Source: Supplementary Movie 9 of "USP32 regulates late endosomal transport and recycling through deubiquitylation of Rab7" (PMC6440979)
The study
The authors ask what USP32, an enzyme that removes ubiquitin from proteins, does in the endosomal system of cultured human cells. They deplete it with siRNA and compare endosomes in living and fixed cells with those in cells given control siRNA.

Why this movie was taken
It is the control siRNA (siCtrl) condition for a live comparison with USP32-depleted cells. Human melanoma MelJuSo cells stably express GFP-Rab7 (green), a small GTPase found on the membrane of late endosomes. Lysotracker DeepRed (magenta) labels acidified compartments. White or pale areas are where the two colours overlap. Single panel, confocal, one frame every 5 s, 50 frames (about 4 min). Scale bar 10 µm. Dashed white lines mark cell boundaries and nuclei as they were at t = 0 and do not follow later movement; not every cell is outlined. No clock is printed.

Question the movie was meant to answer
Where are the GFP-Rab7-positive endosomes in control cells, and how, if at all, do they move over a few minutes?

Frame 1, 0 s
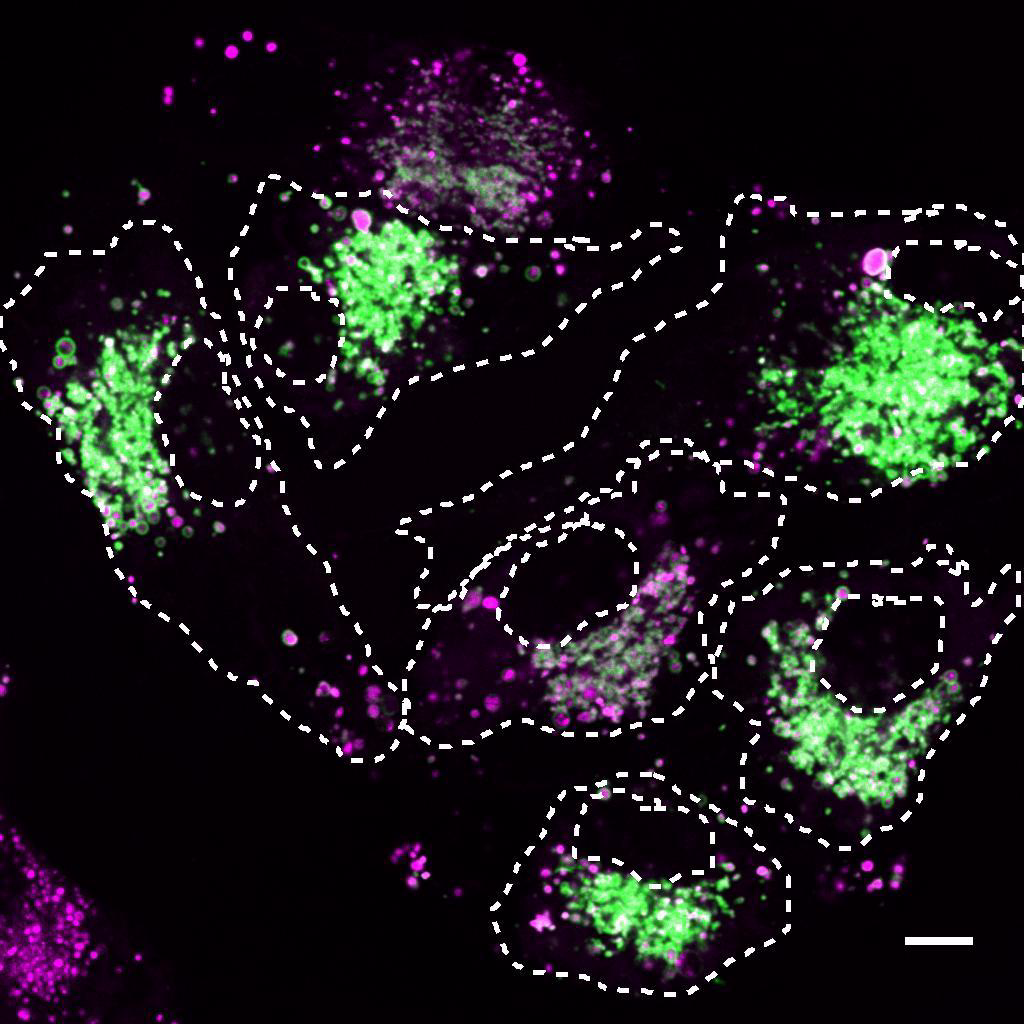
These melanoma cells hold their late endosomes in a compact cloud pressed against one side of the nucleus, sometimes cupping it, while most of the outlying cytoplasm contains only scattered vesicles. Rab7 in its GTP-bound form sits on the late endosomal membrane and recruits effectors. From other work, RILP couples Rab7 to dynein, which carries vesicles along microtubules toward the centrosome, while FYCO1 couples it to kinesin for outward travel. Clustering therefore probably reflects net inward transport plus retention near the microtubule-organising centre, though neither microtubules nor centrosome is labelled here.

At the cloud's edges, individual vesicles resolve as GFP-Rab7 rings around Lysotracker-filled interiors, as expected for a membrane-bound GTPase enclosing an acidic lumen. Some outlying acidic vesicles carry little detectable Rab7; they may be lysosomes with less of it. Cells also differ in reporter level: two have much dimmer GFP-Rab7, and one at the field's edge shows almost only Lysotracker, so the balance of the two signals between cells partly reflects expression.

USP32 is intact in these control cells, so they set the baseline for depletion. The experiment asks whether this arrangement is static or maintained by continuing traffic, which one frame cannot tell.

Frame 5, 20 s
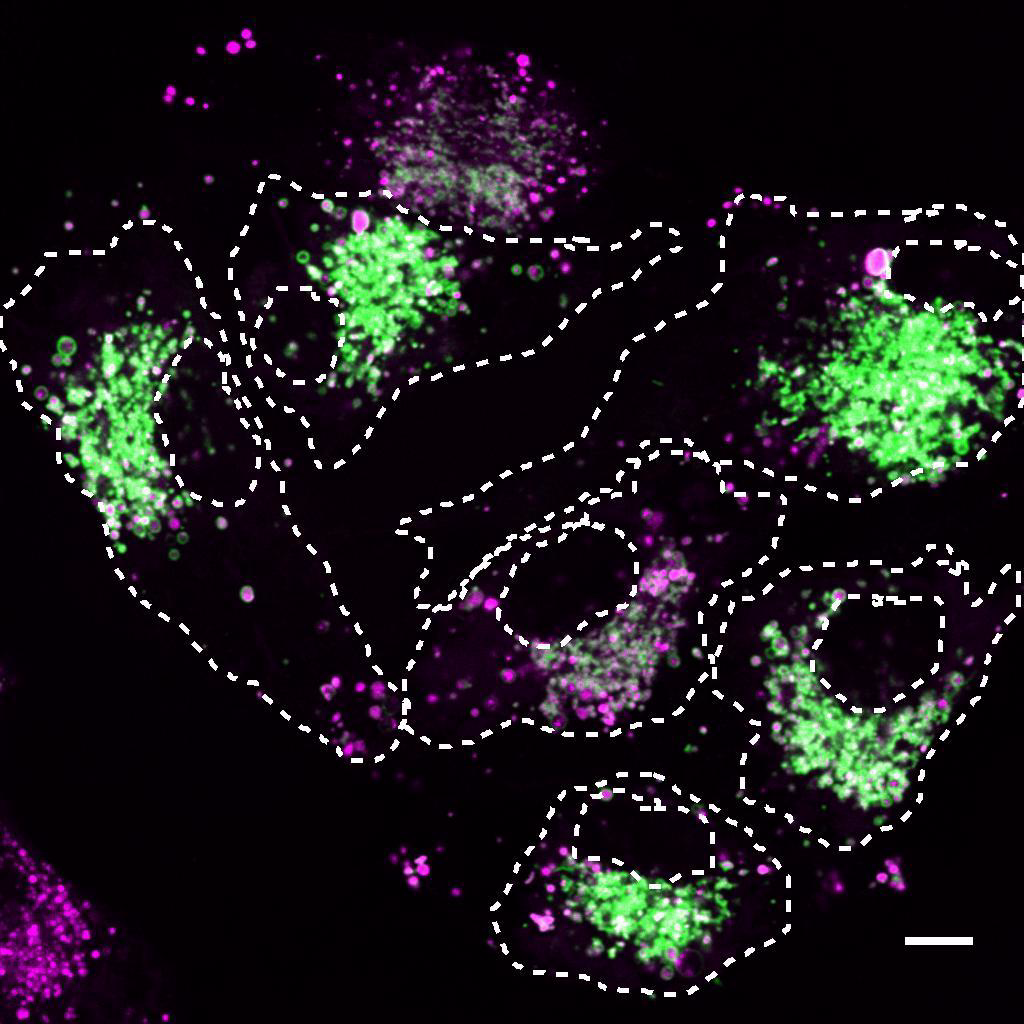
Late endosomes are already in motion here, while the perinuclear clouds stay put. That supports the idea that clustering is maintained alongside traffic rather than being a frozen arrangement. The clearest case is in the elongated cell with the cloud beside its nucleus: an isolated vesicle carrying both Rab7 and Lysotracker travels roughly 9 µm inward across sparse cytoplasm in about 15 s, then nearly stops by 20 s, still well short of the cloud. A net speed near 0.6 µm/s, with an abrupt pause, is too directed for diffusion and fits microtubule-based transport, probably by dynein given the direction, though no motor is labelled.

Most vesicles do not behave this way. The clouds keep their outlines while their fine texture shifts, so their members appear mainly to jostle, although individuals cannot be followed inside them. Large rings near the nucleus barely move, and the acidic vesicles at this cell's far tip shift by only 1-3 µm, as if tethered or crowded. A few acidic vesicles newly visible at another cell's margin may have moved there or come into focus. One inward run cannot establish net flux.

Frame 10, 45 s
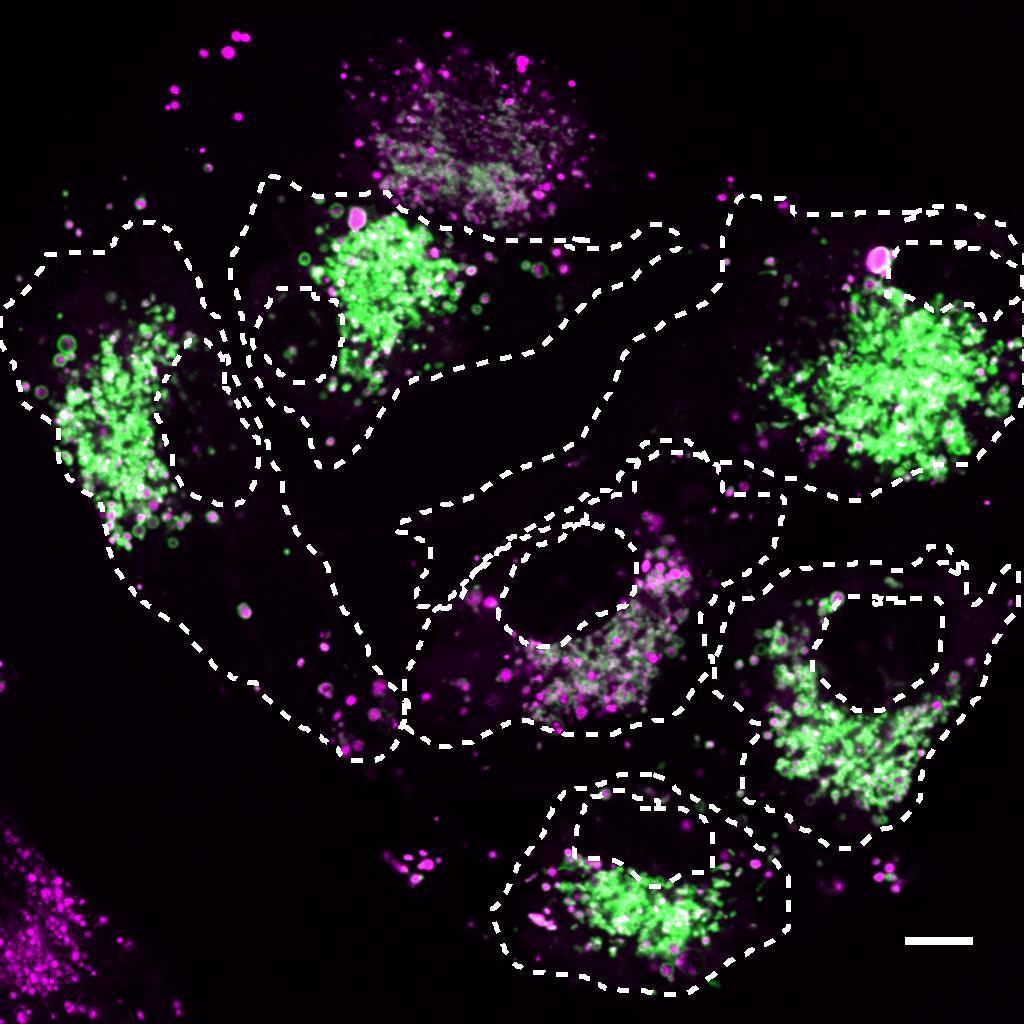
The late endosomes keep their perinuclear arrangement over these 25 s, and most motion is local and without net direction. The vesicle that ran inward in the elongated cell does not resume its run. It wavers around its stopping point and ends about 2.4 µm from it, though only about 1 µm farther from the cloud because much of the shift is sideways, still carrying both Rab7 and Lysotracker. This fits stop-and-go transport in which a vesicle detaches from its track, stays tethered, or has dynein and kinesin opposing each other, but 5 s sampling cannot separate these. It has not joined the cloud.

Acidic vesicles at that cell's far tip rearrange, and one or two move up to about 5 µm inward from the group, yet most remain in the tip. The clouds hold their places beside the nuclei while their internal texture shifts. Retention, probably by crowding, tethering or membrane contacts, therefore seems to matter as much as long-range delivery on this timescale. In these melanoma cells the ER ubiquitin ligase RNF26 is known to restrain vesicles in the perinuclear cloud (PMC4930482), but nothing here reports it.

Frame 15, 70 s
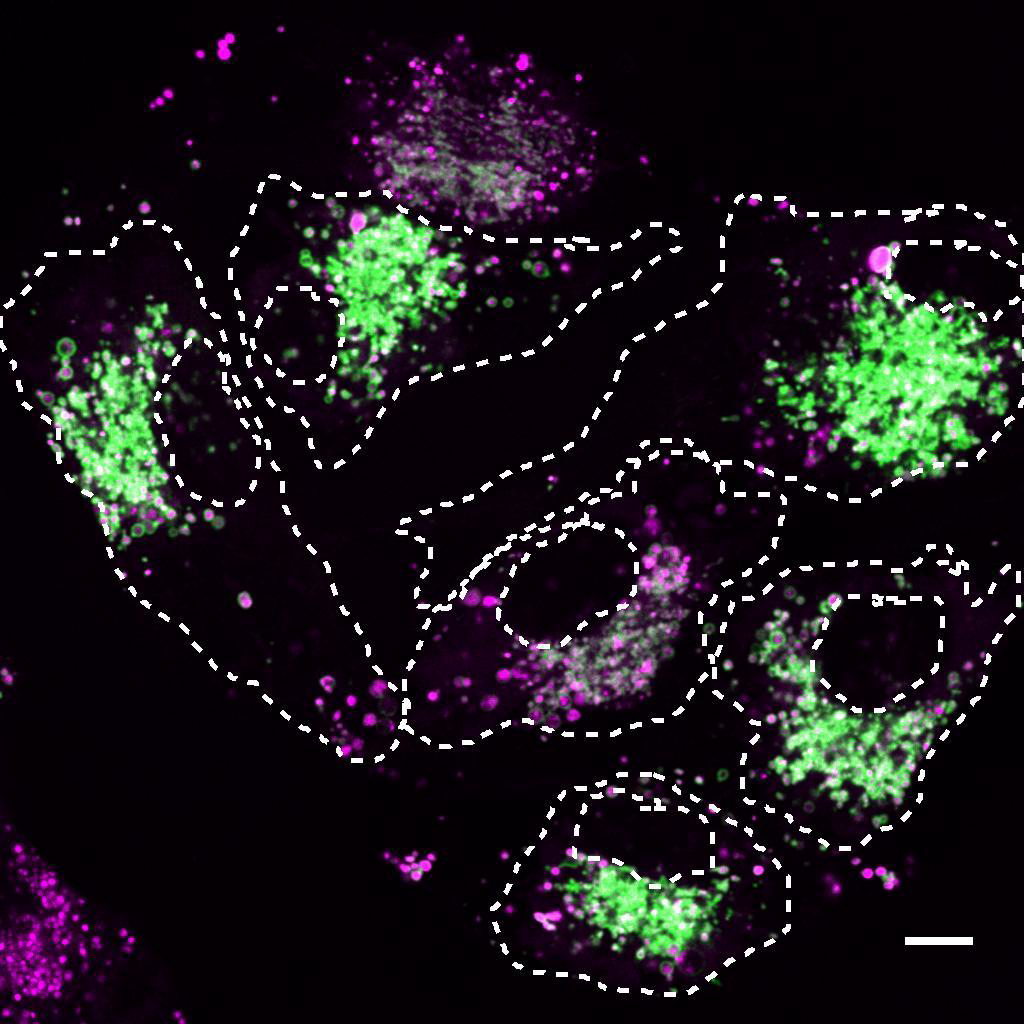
The late endosomes stay clustered, and no vesicle I can follow confidently repeats the long inward run over these 25 s. In the elongated cell, the vesicle that made that run slips slightly farther out by 50 s, then regains 1-2 µm toward the cloud in small back-and-forth steps, and still has not joined it. Such wavering fits tethering or opposing motors, but does not distinguish between them.

Peripheral acidic vesicles rearrange over short distances. Two that lay just behind this cell's far tip are no longer at their earlier positions, while most of the tip group remains, so the group persists even as its members shift or leave focus. In the lowest outlined cell, the bright acidic structure beside the cloud changes from a stretched body at 45 s to three parts with gaps between them by about 65 s, then closes up into a branched outline. Several touching vesicles explain this most simply, though a lysosome changing shape is not excluded.

The clouds keep their places beside the nuclei while small gaps and protrusions at their margins change. In control cells, then, local mobility coexists with stable perinuclear retention, though matched entry and exit within the dense clouds would escape detection here.

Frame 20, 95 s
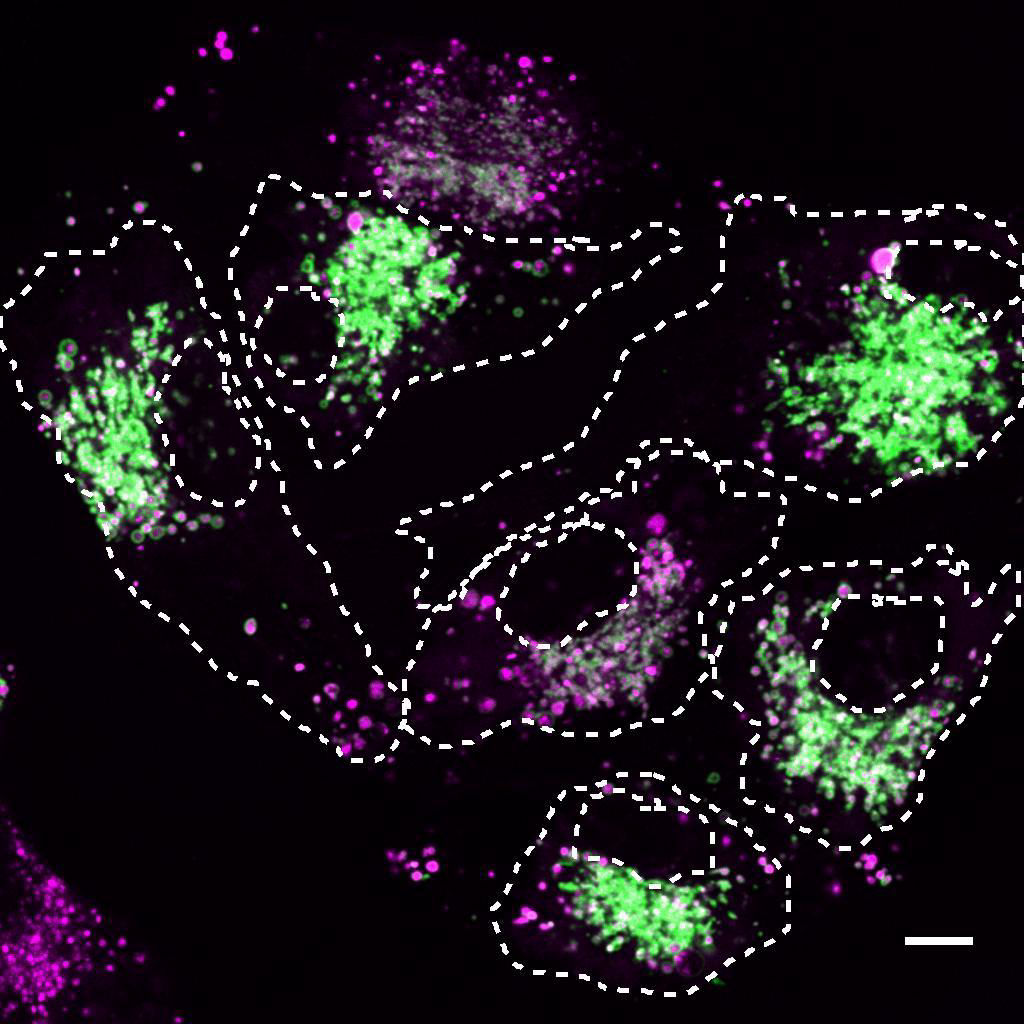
The isolated late endosome in the elongated cell reverses course, showing that one vesicle can travel both ways. It wavers near its old position until about 85 s, then moves roughly 4 µm away from the cloud in two consecutive steps over 10 s, still carrying Rab7 and Lysotracker. At about 0.4 µm/s while its surroundings stay put, this looks like active transport, probably by kinesin. It weakens the idea of a firm tether and favours a vesicle that switches between opposing motors, although neither motor is labelled.

In the lowest outlined cell, the branched acidic structure exchanges members. Its lower lobe separates at about 80 s as a small pair, while another acidic vesicle moves about 1.5 µm in from near the cell margin and comes to touch the remaining body by 85-90 s. Parts that join and leave like this are better explained by touching vesicles than by one remodelling lysosome, though brief fusion and fission cannot be excluded.

The perinuclear clouds remain in place, with only their edges and texture changing. Their retention evidently does not require every outlying vesicle to move inward.

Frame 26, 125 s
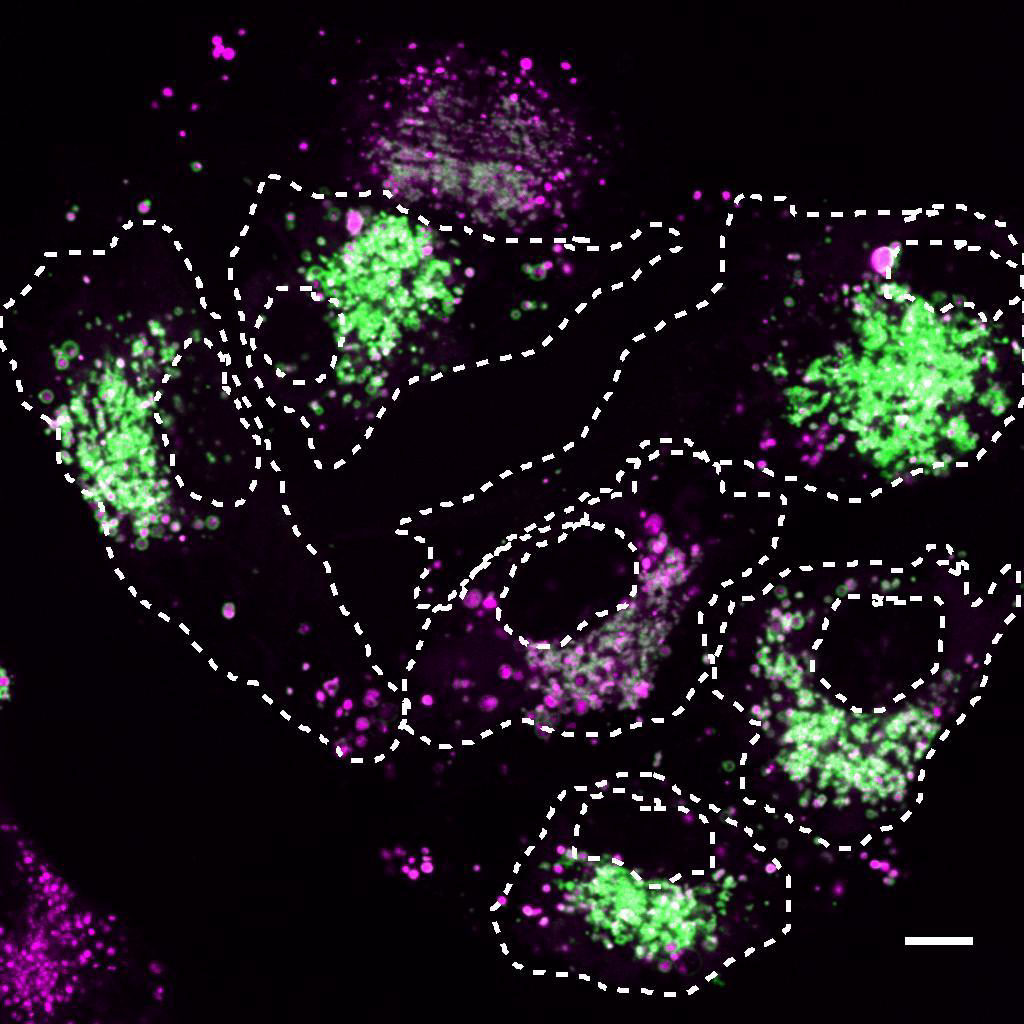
The isolated late endosome in the elongated cell reverses again, now travelling about 4-5 µm back toward the cloud in roughly 10 s, still carrying Rab7 and Lysotracker. By about 110 s the run has ended. The vesicle then slips outward by 1-2 µm and stalls, still well short of the cloud. Inward and outward runs at similar speeds (0.4-0.6 µm/s), separated by pauses, strengthen the case for one vesicle alternating between dynein- and kinesin-driven movement, probably with both motors bound, though neither is labelled. Its shuttling gives little net delivery over two minutes.

In the lowest outlined cell, the lobed acidic structure gives way to separate spots, one now at the margin. This favours a group of touching vesicles that came apart, although fission of a single lysosome remains possible.

The perinuclear clouds hold their positions while individual rings shuffle within them and along their edges. In these control cells, retention of the bulk population continues alongside reversible peripheral traffic.

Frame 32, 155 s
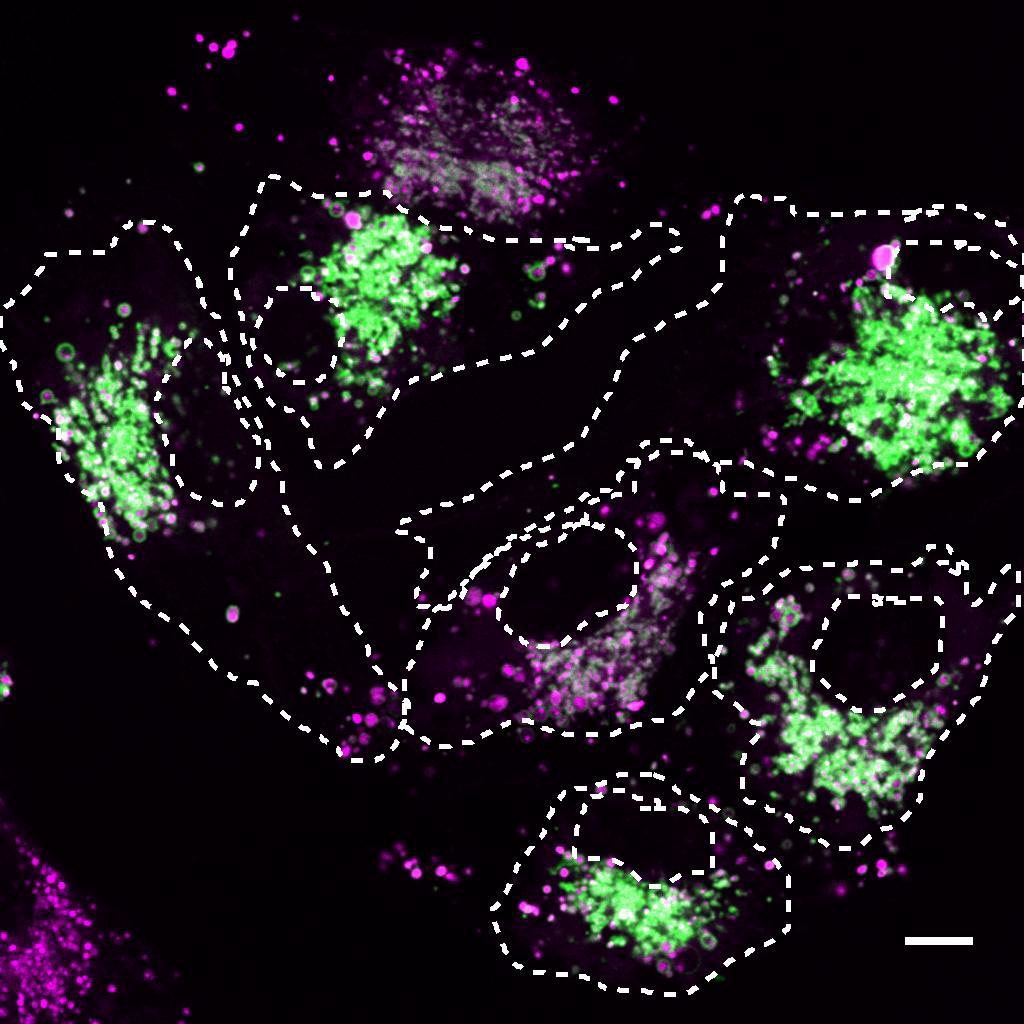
Late endosomes next to the nucleus can reorganise without the perinuclear population dispersing. In the cell whose cloud cups its nucleus from below, the arm of late endosomes running up one side starts as a loose, broad collection. From about 140 s it narrows to a thin chain ending in a rosette of touching rings about 4 µm across, while the main mass stays in place. The rings remain distinct, so this looks like clustering rather than fusion. In other cells, PLEKHM1, which binds both Rab7 and Arl8b, clusters late endosomes and lysosomes with the HOPS tethering complex (PMC5379943), but alignment on shared microtubules or slight focal change could produce the same pattern.

The shuttling vesicle in the elongated cell is now nearly still, with a net shift under 1 µm in 30 s and both signals retained, so its pauses can outlast its runs. Yet a smaller vesicle carrying both signals crosses the same cytoplasm in the opposite sense to delivery, running about 8 µm toward the far tip from 135 to 155 s. At up to 0.6 µm/s this is probably kinesin-driven. Transport is therefore still available there while its neighbour waits. Most acidic vesicles in the tip move only a few micrometres and remain as a group.

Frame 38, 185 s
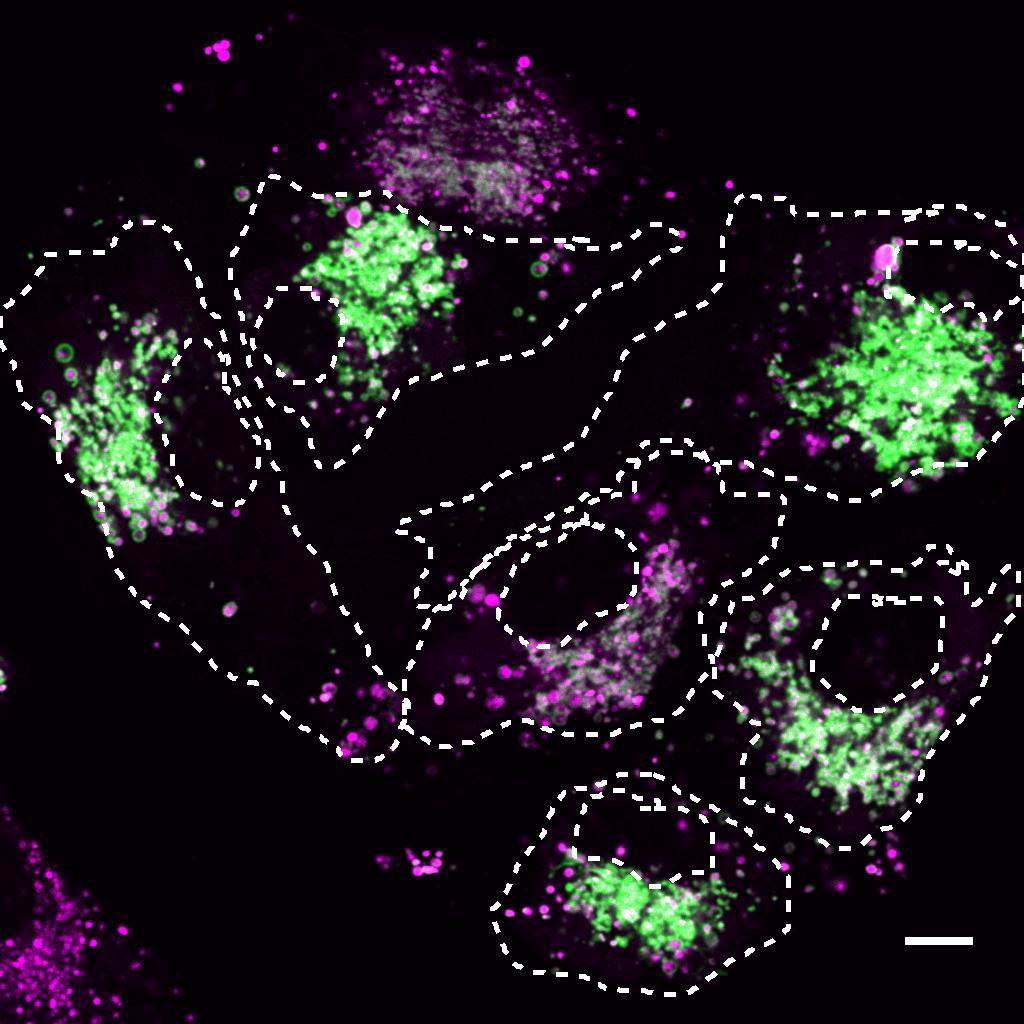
Acidic vesicles in thin outlying cytoplasm gather into tighter groups without heading for any cloud. Beside the lowest outlined cell, the brightest members of a strung-out group draw into a knot roughly 5 µm across, though a dimmer trio stays a few micrometres off; another group near the top cell compacts, briefly reopens and compacts again. Vesicles may be meeting on shared microtubules and tethering; retraction of a thin cell process would look similar.

Peripheral vesicles can also travel far. In the Lysotracker-dominated cell at the field's edge, a bright acidic vesicle with little Rab7 signal leaves the crowded interior and runs about 7 µm outward from 175 to 185 s, near 0.7 µm/s, probably by kinesin. Inside the lowest outlined cell, the paired or lobed acidic structure spreads by 185 s into a row of three spots, as touching vesicles would, without excluding earlier fission.

The rosette in the cell with the cupped nucleus persists, while the chain joining it to the main mass thins and leaves a gap. The shuttling vesicle remains paused, now for over a minute. The perinuclear clouds stay in place.

